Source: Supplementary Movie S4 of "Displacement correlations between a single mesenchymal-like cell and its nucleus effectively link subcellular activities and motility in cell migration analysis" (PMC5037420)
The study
The authors film single mesenchymal-like cells together with their nuclei, measure how far the centre of the cell and the centre of the nucleus move in each time step, and test whether comparing the two displacements can describe what the cell is doing as it migrates.

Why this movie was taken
It is one of four one-hour example movies, each chosen to illustrate a different typical mode of migration. It shows a single, otherwise untreated NIH 3T3 mouse fibroblast on a fibronectin-coated glass-bottom dish. The cell expresses red fluorescent protein (RFP), which shows the cell body and outline; the nucleus is stained with the live DNA dye Hoechst 33342. In the file the cell appears magenta and the nucleus whitish; the paper does not state the display colours. Single panel, widefield fluorescence, 20x objective. Images were taken every 1 min for one hour; the file has about 179 frames, so video frames do not match acquisition steps one to one. No clock or scale bar is visible in the frames supplied.

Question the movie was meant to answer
How do the cell's outline and position change over the hour, and how does the nucleus move relative to the cell body?

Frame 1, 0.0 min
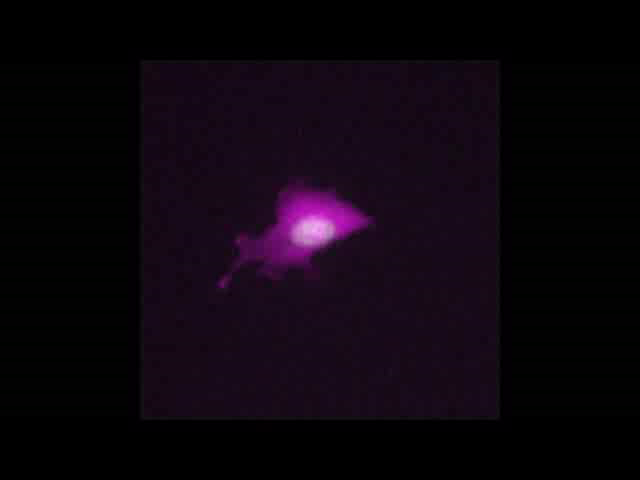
A lone NIH 3T3 fibroblast is gripping a fibronectin coat, and the movie asks how its body and nucleus share the work of moving. Such cells normally push out thin lamellipodia by polymerising actin, anchor them through integrin adhesions, and use myosin II contraction to draw the body forward and peel the rear away. The nucleus, the largest and stiffest cargo, is linked to actin and microtubules through the LINC complex, so it can be pulled, pushed or held back. Comparing its displacement with that of the whole cell should therefore show whether the outline is merely being remodelled or the cell is truly being carried along.

At the start the cell is spread and asymmetric. The RFP, which in widefield roughly follows cell thickness, is strongest around and beside the oval, Hoechst-stained nucleus, where the cytoplasm tapers to a blunt point. On the opposite side the cell thins into a faint, ragged sheet, from which a slender process runs out to a small knob, probably an adhesion-held tip. That process could be a retracting tail or a probing extension, and the thin sheet could be advancing or withdrawing; one frame cannot give the direction of migration. The smooth, intact nucleus suggests an interphase cell.

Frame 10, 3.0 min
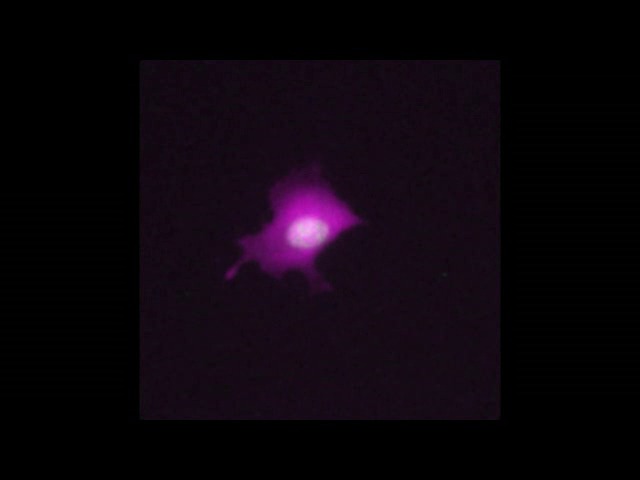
The fibroblast is redistributing its spreading: it pushes out on two opposite flanks while both ends of its original long axis draw in. A thin, faint RFP sheet spreads beyond the thick perinuclear cytoplasm on one flank, and on the other a small stub lengthens steadily into a flared process. This steady outgrowth over minutes fits Arp2/3-driven actin assembly in lamellipodia, probably stabilised by new integrin adhesions to the fibronectin.

Meanwhile the slender process shortens and thickens toward its tip, which favours the retracting-tail reading, and the pointed end also pulls back slightly. Myosin II contraction against weakening adhesions would explain both, though actin and adhesions are unlabelled here.

The nucleus keeps its oval shape and drifts away from the pointed end by about an eighth of its length in three minutes, at least as far as the centre of the outline moves. The thick cytoplasm around it shifts the same way, as if the retreating pointed end were displacing both. Nuclear movement is therefore already under way, but across the two growing flanks and not toward either of them; with protrusions on opposing sides the cell has not committed to one front.

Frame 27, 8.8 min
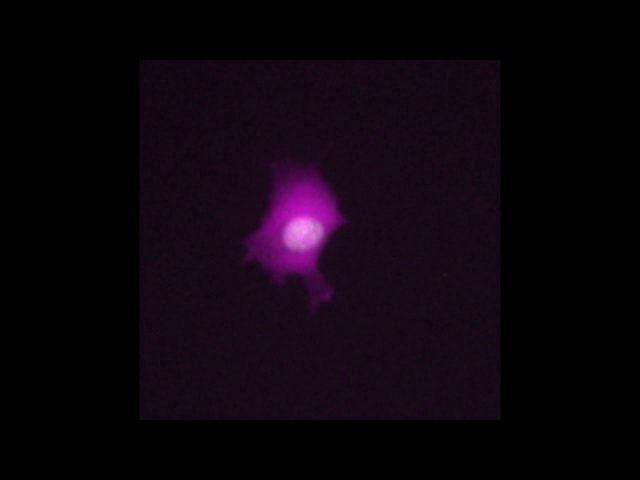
The fibroblast is swapping its long axis: it draws in both old ends while the two protruding flanks keep extending, so it is now elongated roughly at right angles to its starting shape. The slender tail shortens steadily and is absorbed into a short spike on the margin, confirming it as a retracting tail. Its gradual withdrawal, without a snap, suggests adhesions sliding or releasing piecemeal under contraction. The pointed end retreats by nearly half a nuclear length.

On one flank the thin RFP sheet fills out into a broad, blunt front; on the other, the flared process lengthens by about half a nuclear length. Membrane and cytoplasm recovered from the shrinking ends probably help supply this growth, although RFP cannot trace that transfer.

The nucleus shifts by another eighth of its length in the same direction as before, away from the retreating pointed end, so it has now moved about a quarter of its length in all and further than the centre of the outline. It hardly moves toward either growing flank, where opposing protrusions probably balance. It also becomes slightly rounder. In other fibroblasts the nuclear surface follows nearby moving cell edges [PMC8730821], and the retracting pointed end could act on it in this way.

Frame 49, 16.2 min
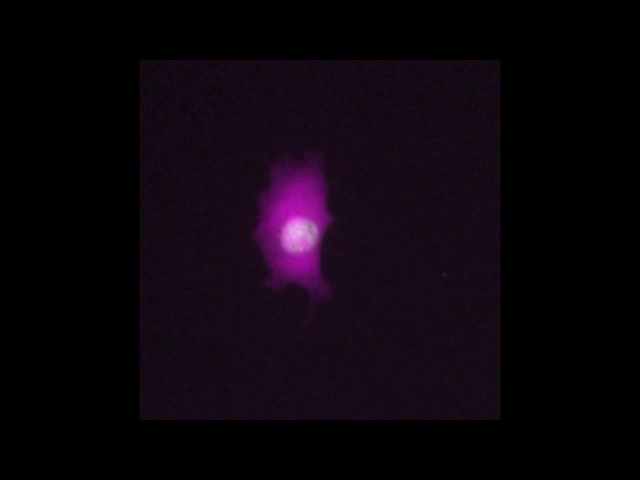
The fibroblast is settling onto its new long axis, with both old ends shrinking into small corners on its flanks. The former pointed end retreats by about a third of a nuclear length and the old tail side by slightly less, so the cell becomes narrower, consistent with myosin-driven contraction working against adhesions that still hold those corners.

The broad front keeps advancing, though more slowly, and divides into two faint lobes, suggesting that protrusion is locally uneven. At the opposite end, the flared process broadens where it joins the body while its foot stays put. A fine thread lengthens from it until about 12.5 min, then stalls. Because its tip moved outward, it is more likely a filopodium-like extension than a retraction fibre. The concave edge between the foot and the neighbouring corner fits a contractile margin spanning two adhesions.

The nucleus becomes rounder and drifts about a tenth of its length further from the old pointed end, more slowly than before. Its steps have all run the same way and now add up to about a third of its length, which places it closer to the middle of the narrowing cell. Its chromatin pattern turns by only a few degrees, so the rounding is a change of shape. Along the new axis neither end has won.

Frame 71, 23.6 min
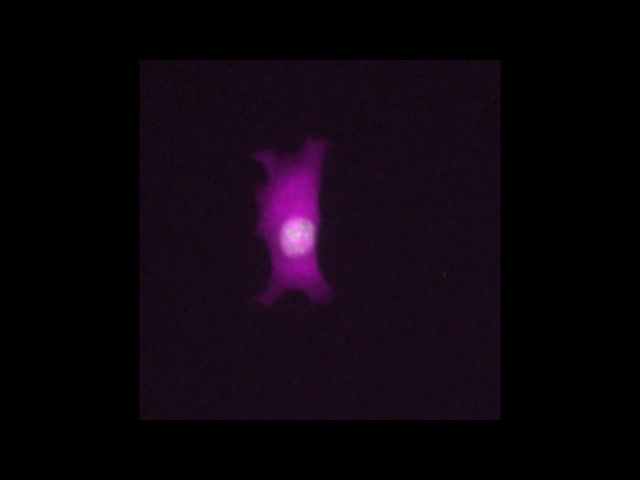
The fibroblast is consolidating the new axis into a four-cornered, bipolar shape: it extends at both ends while its waist narrows. The two lobes of the broad front become separate arms, each advancing by roughly a third to half a nuclear length, mostly before about 20 min, then nearly stalling. At the opposite end, the established foot stays put while the other corner grows into a matching foot, lengthening mostly before about 20 min and then splaying sideways by about a quarter of a nuclear length. Protrusion is thus concentrated at corners, with concave edges between them, as expected if adhesions anchor the tips and contractile actin spans the gaps. The fine thread shortens and disappears, so it was a transient probe.

Both flank corners shrink; one is almost absorbed, bringing the margin close to the nucleus. The nucleus lengthens along the new axis and narrows across it, each by nearly a tenth. Its outline axis turns by about 40 degrees but its chromatin pattern by only about 12, so it is mainly being reshaped, probably by lateral squeezing or the inward-moving margins, while also rotating slowly. Its centre shifts by less than a tenth of its length, so shape change now outpaces nuclear transport, and the cell is stretching more than travelling.

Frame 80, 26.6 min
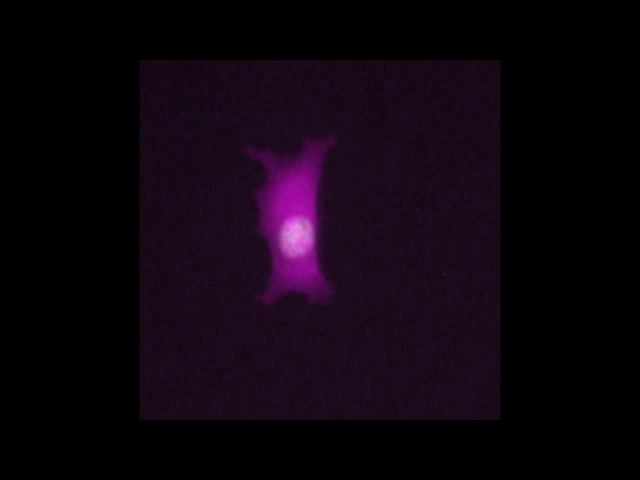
The fibroblast is now probing mainly at one end: the two arms of the former broad front resume growing after their near stall, but they splay apart rather than advance together. One arm thins into a slender process and reaches outward by about a quarter of a nuclear length. The other spreads its tip into a small fork, with the outer prong extending sideways by slightly less. The margin between the arms does not advance and becomes a little more concave, so outgrowth stays confined to the tips, probably by local actin assembly and new adhesions, with tension holding the edge between them.

Both feet at the opposite end remain essentially in place, suggesting that they are still anchored. Beside the nucleus, the last trace of a flank corner smooths into a gently concave margin, as expected for a contractile edge under lengthwise tension.

The nucleus narrows slightly, but its centre moves by no more than about a twentieth of its length. Growth at the arms is not yet pulling it forward.

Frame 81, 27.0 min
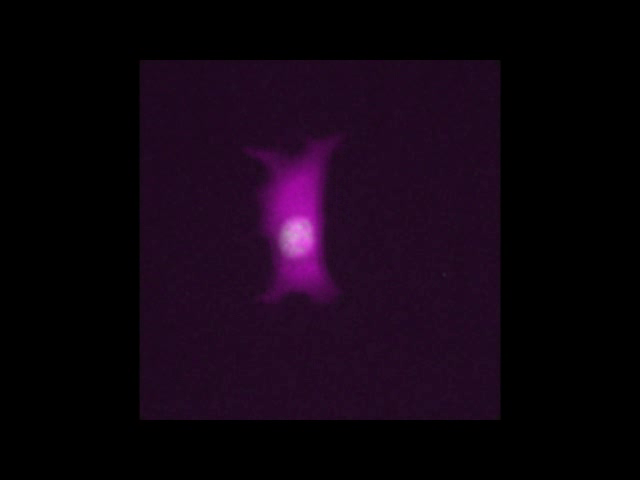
The fibroblast probably does not change its mechanics in this step; it still appears stretched between splayed arms and planted feet around a stationary nucleus. Most of the RFP outline shifts sideways by about a tenth of a nuclear length, away from the old tail's flank, while the Hoechst-stained nucleus stays put, so a strip of cytoplasm now separates it from the margin it had almost touched. Both flanks, both feet and the concave edges move the same way in under a minute, the RFP edges blur and the RFP background rises. Adhesion-anchored feet would hardly slide together like this, so a displaced RFP exposure, perhaps blended with the one before it, is more likely than cell translocation.

The forked arm now appears to taper to one outer tip, and the slender arm keeps its reach despite the offset. Prong loss and slight arm growth are possible, but blur leaves both uncertain. Scored literally, this step would count as body movement without nuclear movement; only a lasting displacement in later frames would support that.

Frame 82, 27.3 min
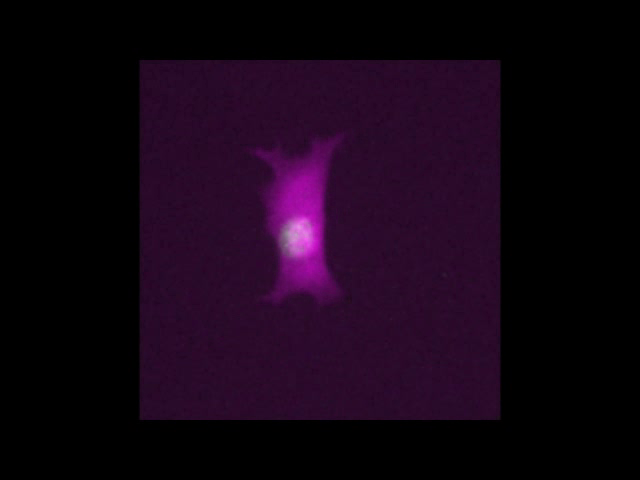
The fibroblast shows no convincing movement in this step: it remains stretched between its splayed arms and planted feet, and the nucleus stays in place. The RFP outline sharpens and moves further in the same direction as at 27.0 min, so it now lies about a fifth of a nuclear length from its 26.6 min position, with a still brighter RFP background. The margin on the old tail's flank is brought against the nucleus, and the nuclear rim on that side has almost no RFP over it. Since cytoplasm must surround the nucleus, the RFP and Hoechst images are probably misaligned; a real slide of this size would need every foot and arm to release at once without dragging the nucleus. The sharp edges argue that defocus is not the main cause.

The forked arm still tapers to one outer tip, with only a low bump on its inner side, so its earlier inner prong may really be shrinking. A short spike now stands on the inner side of the slender arm. The sharply concave edge between the arms still fits adhesion-held tips with contractile tension between them. A jump like this would add false body displacement, so it should not be scored as migration.

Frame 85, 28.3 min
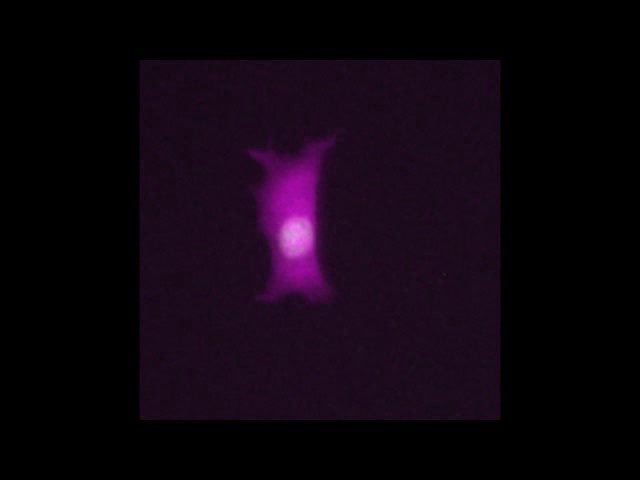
The fibroblast shows no convincing migration here; it stays stretched between its splayed arms and its feet, and the Hoechst-stained nucleus does not move or change shape. Its RFP outline swings back by most of the fifth of a nuclear length it had jumped, and the raised RFP background falls with it. Both flanks, both feet and the concave edge between the arms return together, which anchored adhesions could not do in a minute. The excursion at 27.0 to 28.0 min was therefore most likely one displaced RFP exposure, smeared over neighbouring video frames.

RFP again overlies the whole nucleus, including the rim left almost bare at 27.3 min, as expected for a nucleus enclosed in cytoplasm. Body displacement measured across these steps remains unreliable, in both directions.

One change does look real: a fine thread rises from the inner side of the slender arm into the gap between the arms, where only a short spike stood at 27.3 min. It is probably a filopodium-like probe, growing where the margin itself does not advance.

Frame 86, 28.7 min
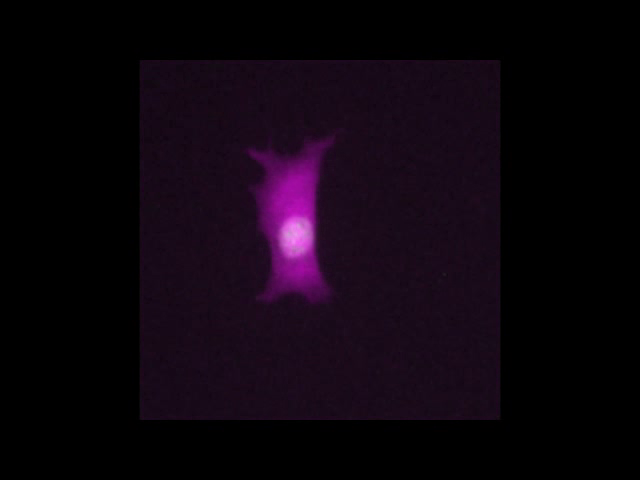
The fibroblast shows no resolvable movement here: it stays stretched between its splayed arms and its two feet, and the Hoechst-stained nucleus keeps its place and shape. The RFP outline sharpens and completes its return, so that flanks, arms and feet lie almost exactly where they were at 26.6 min and RFP covers the whole nucleus. The lasting displacement that would have supported real body movement is therefore absent, and the intervening jump tells us nothing about migration.

The arch between the feet and the small spur on the flank below the slender arm look crisper, which is clearer imaging, not contraction or new outgrowth. The fine thread between the arms is still there, which favours a real probe over a trace of the blurred images. This step is shorter than the one-minute acquisition interval, so it adds little independent evidence. The concave edges still fit tension held between anchored corners, with no sign that either end is releasing or that the nucleus is being pulled.

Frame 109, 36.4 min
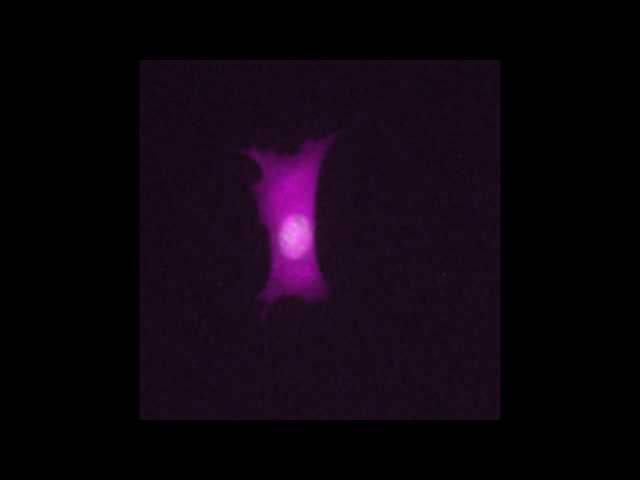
The fibroblast stays anchored and probes from several corners while its nucleus rotates in place. One foot, on the old tail's flank, sends out a thin process from about 33.7 min that extends nearly half a nuclear length beyond the planted corner. Because its tip moves outward while the foot barely shifts, it is an extension and not a retraction fibre, probably a narrow, actin-driven probe. The opposite foot draws in slightly, by about a tenth of a nuclear length.

At the other end, the slender arm on the same flank reaches outward by about a third of a nuclear length until roughly 35 min, then withdraws to near its starting reach, as if its tip failed to form lasting adhesions. The fine thread beside it fades after about 32 min, and by 36.4 min this arm ends in a low fork. The other arm, forked earlier, is now tapered and hardly changes.

The nucleus lengthens by only a few per cent and its centre stays put, but its chromatin pattern turns by about 15 degrees, in the same sense in which its long axis turned earlier. Unbalanced cytoskeletal drag on the nuclear surface could rotate it like this without carrying it toward either end.

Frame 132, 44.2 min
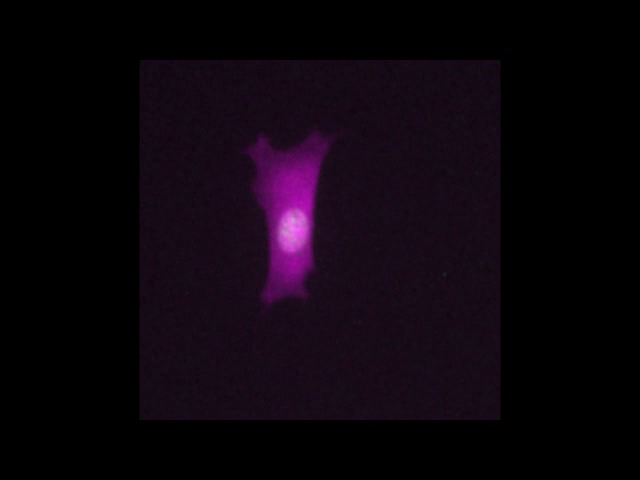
The fibroblast is beginning to favour the arm end: its foot end narrows and gives ground while the arms broaden and the nucleus drifts toward them. The arm on the old tail's flank is now the forked one. The foot on the opposite flank draws inward by nearly half a nuclear length, mostly after 39 min, leaving a small shoulder on the flank by about 42.8 min. This gradual, stepped withdrawal fits adhesions releasing piecemeal under contraction. The other foot shifts inward only slightly, and its thin process withdraws almost completely, so that probe did not establish lasting reach.

The forked arm's inner prong extends by about a third of a nuclear length, clearest by 44.2 min, and the other arm widens on its inner side without gaining reach.

The nucleus moves toward the arms by about a seventh of its length, mainly after 40 min, and narrows slightly. The drift starts as the foot is giving way, so weakening rear anchorage could let forward pull or rear contraction displace it. The Hoechst image jumps sideways between about 42 and 43 min, along with a stationary speck on the dish, so that jump is not nuclear movement; the drift along the cell axis runs smoothly through it. The shift is small, so commitment to migration remains tentative.

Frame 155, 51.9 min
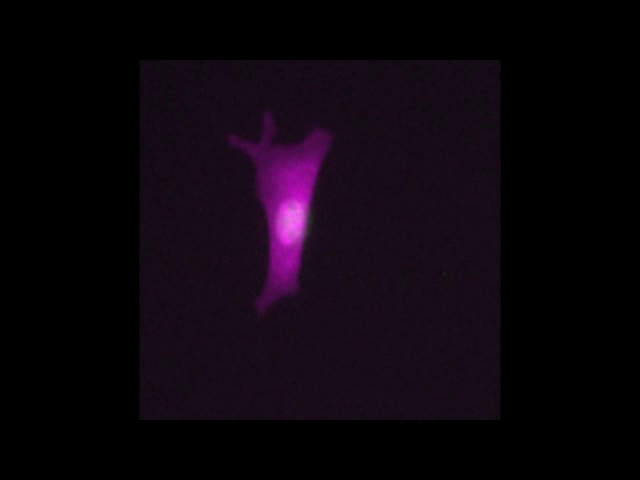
The fibroblast now carries its nucleus steadily toward the arms while stretching at both ends, so nuclear transport is clearer but the rear has not let go. The nucleus advances by about a fifth of its length, gradually across the interval and with little change in shape, which makes the drift after 40 min look real.

At the leading end, the forked arm's two prongs each lengthen by about half a nuclear length, mostly after 47 min, like narrow actin-driven probes. The other arm becomes broader and blunter, and the margin between the arms advances slightly, by less than the nucleus does.

At the rear, the flank shoulder is absorbed by about 47 min, the foot below it draws in, and the rear waist narrows by about a fifth. Contraction there may help push the nucleus forward, although forward pull fits equally well.

The opposite foot extends backward by up to about a fifth of a nuclear length, so the earlier reading that the foot end was giving ground holds for only one foot. From about 50 min the Hoechst image is again displaced sideways, as a stationary speck on the dish shows, and it has not fully recovered by 51.9 min; apparent sideways nuclear movement here is unreliable, while the body outline is unaffected.

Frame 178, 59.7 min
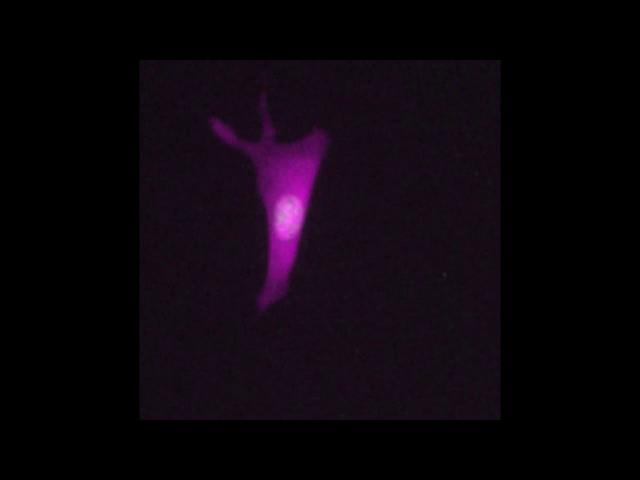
The fibroblast ends the hour polarised toward its forked arm, with its rear reduced to a narrow tail. The fork's outer prong lengthens by about half a nuclear length, mostly after 53 min, then its tip swells into a paddle from about 58 min, as if a thin probe had gained adhesion and was filling with cytoplasm or spreading. The inner prong also lengthens, chiefly around 56 min, but thins. The other arm narrows, so outgrowth is uneven.

At the rear, the flank foot draws in by about a fifth of a nuclear length, merging with its partner into one taper. That partner's tip retreats slightly, so its backward extension was not sustained. The waist narrows again, consistent with contraction against weakening adhesions.

The nucleus keeps its shape and drifts just over a tenth of its length toward the arms, slower than before, again gaining slightly on the margin between them. This axial transport follows late, after the axis was set and the rear began to narrow, and differs from the early drift, which ran across that axis. Whether pull or rear squeezing drives it remains unresolved.

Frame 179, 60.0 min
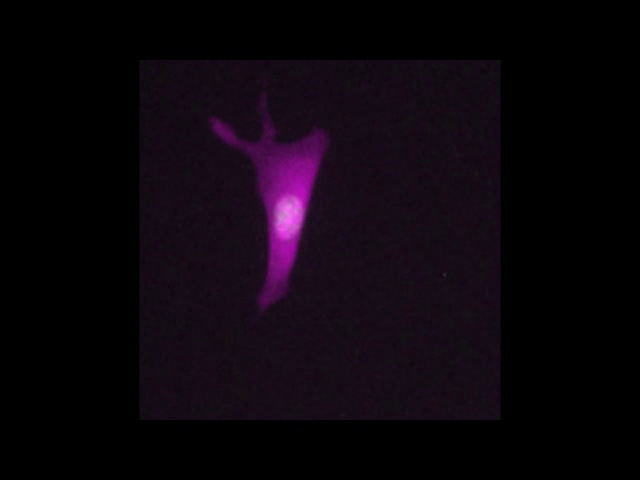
The fibroblast does not visibly change in this last step: the paddle-tipped prong, the thin inner prong, the blunter arm and the tapered rear all hold their places, and the Hoechst-stained nucleus neither moves nor changes shape. The step is shorter than the one-minute acquisition interval and probably repeats the same image, so it cannot show whether the cell has paused or whether the paddle has gained lasting adhesion.

The hour therefore ends with the cell stretched between spread arms and a narrow tail that has not visibly let go. Over the movie, the nucleus moved in two phases: it drifted by about four tenths of its length away from the old pointed end while the outline turned its long axis, almost stopped from about 24 to 36 min while still rotating, then advanced about half its length along the new axis toward the arms, mostly after 40 min. The early drift fits retraction of an old end, and the later one fits protrusion and adhesion setting an axis before force shifts the nucleus along it, but without labelled actin, myosin or adhesions the source of either force stays open.

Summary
This NIH 3T3 fibroblast moves its nucleus in two phases, first across its new axis and later along it. Such cells are known to couple actin to the nucleus through LINC complexes [PMC8043254]; actin, adhesions and myosin are unlabelled here. From 0 to about 9 min, two flanks extend while both old ends, including a slender tail, retract. By 23.6 min the cell is bipolar and four-cornered, roughly at right angles to its starting shape. Meanwhile the nucleus drifts about four tenths of its length away from the old pointed end, fastest in the first three minutes and then ever more slowly. From about 24 to 36 min, corners probe and withdraw while the nucleus rotates almost in place. As one foot gives way around 40 min, the nucleus starts toward the arms. By 60 min the forked arm carries a paddle-tipped prong and a thin prong, and the rear is a narrow, apparently still attached taper.

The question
The movie answers this partly. The outline turns its long axis and lengthens (0.0 versus 23.6 min), then polarises toward the arms while the rear narrows but stays in place (44.2 versus 60.0 min). Early on, the nucleus moves further than the centre of the outline, because protrusions on opposite flanks leave that centre almost in place; it moves about 4% of its length per minute at first and under 1% around 30 min. After about 36 min, the nucleus and the outline's centre move the same way, the nucleus by about half its length and the outline's centre somewhat further, since its arms extend and its rear narrows. Brief sideways image offsets (RFP at 27 to 28 min, Hoechst at 42 to 43 and 50 to 52 min) create false body-versus-nucleus differences of up to a fifth of a nuclear length and then vanish. One hour and one cell cannot show whether the rear releases or what force moves the nucleus.

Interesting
The nucleus reshapes first and rotates later. From 3 to 24 min its outline axis turns by more than 50 degrees, through a rounder shape, but its chromatin pattern by only about 20; from 24 to 41 min the chromatin turns roughly 30 degrees more while the outline axis turns about 13, and then rotation stops. In other fibroblasts the nucleus is reshaped by nearby moving cell edges and does not spring back [PMC8730821], which fits the first part. Confidence is good for the order, moderate for the angles at this resolution. Labelled chromatin spots, with and without LINC disruption, would test the cause.

The nucleus keeps a constant distance from the concave margin between the arms from 23.6 to about 44 min, then gains on it by nearly a fifth of its length by 60 min, while its distance to the rear tip grows by more than half a nuclear length over the whole period. A simple fixed link to that margin therefore does not explain the late advance; squeezing by the narrowing rear, or a pull that shortens, could. Cutting the margin or the rear with a laser and tracking nuclear recoil would separate them.

One prong swells into a paddle after 58 min while its neighbour thins. Selective adhesion could decide which probe persists. The shape is clear, the cause speculative; paxillin imaging over longer times and micropatterned fibronectin would test it.

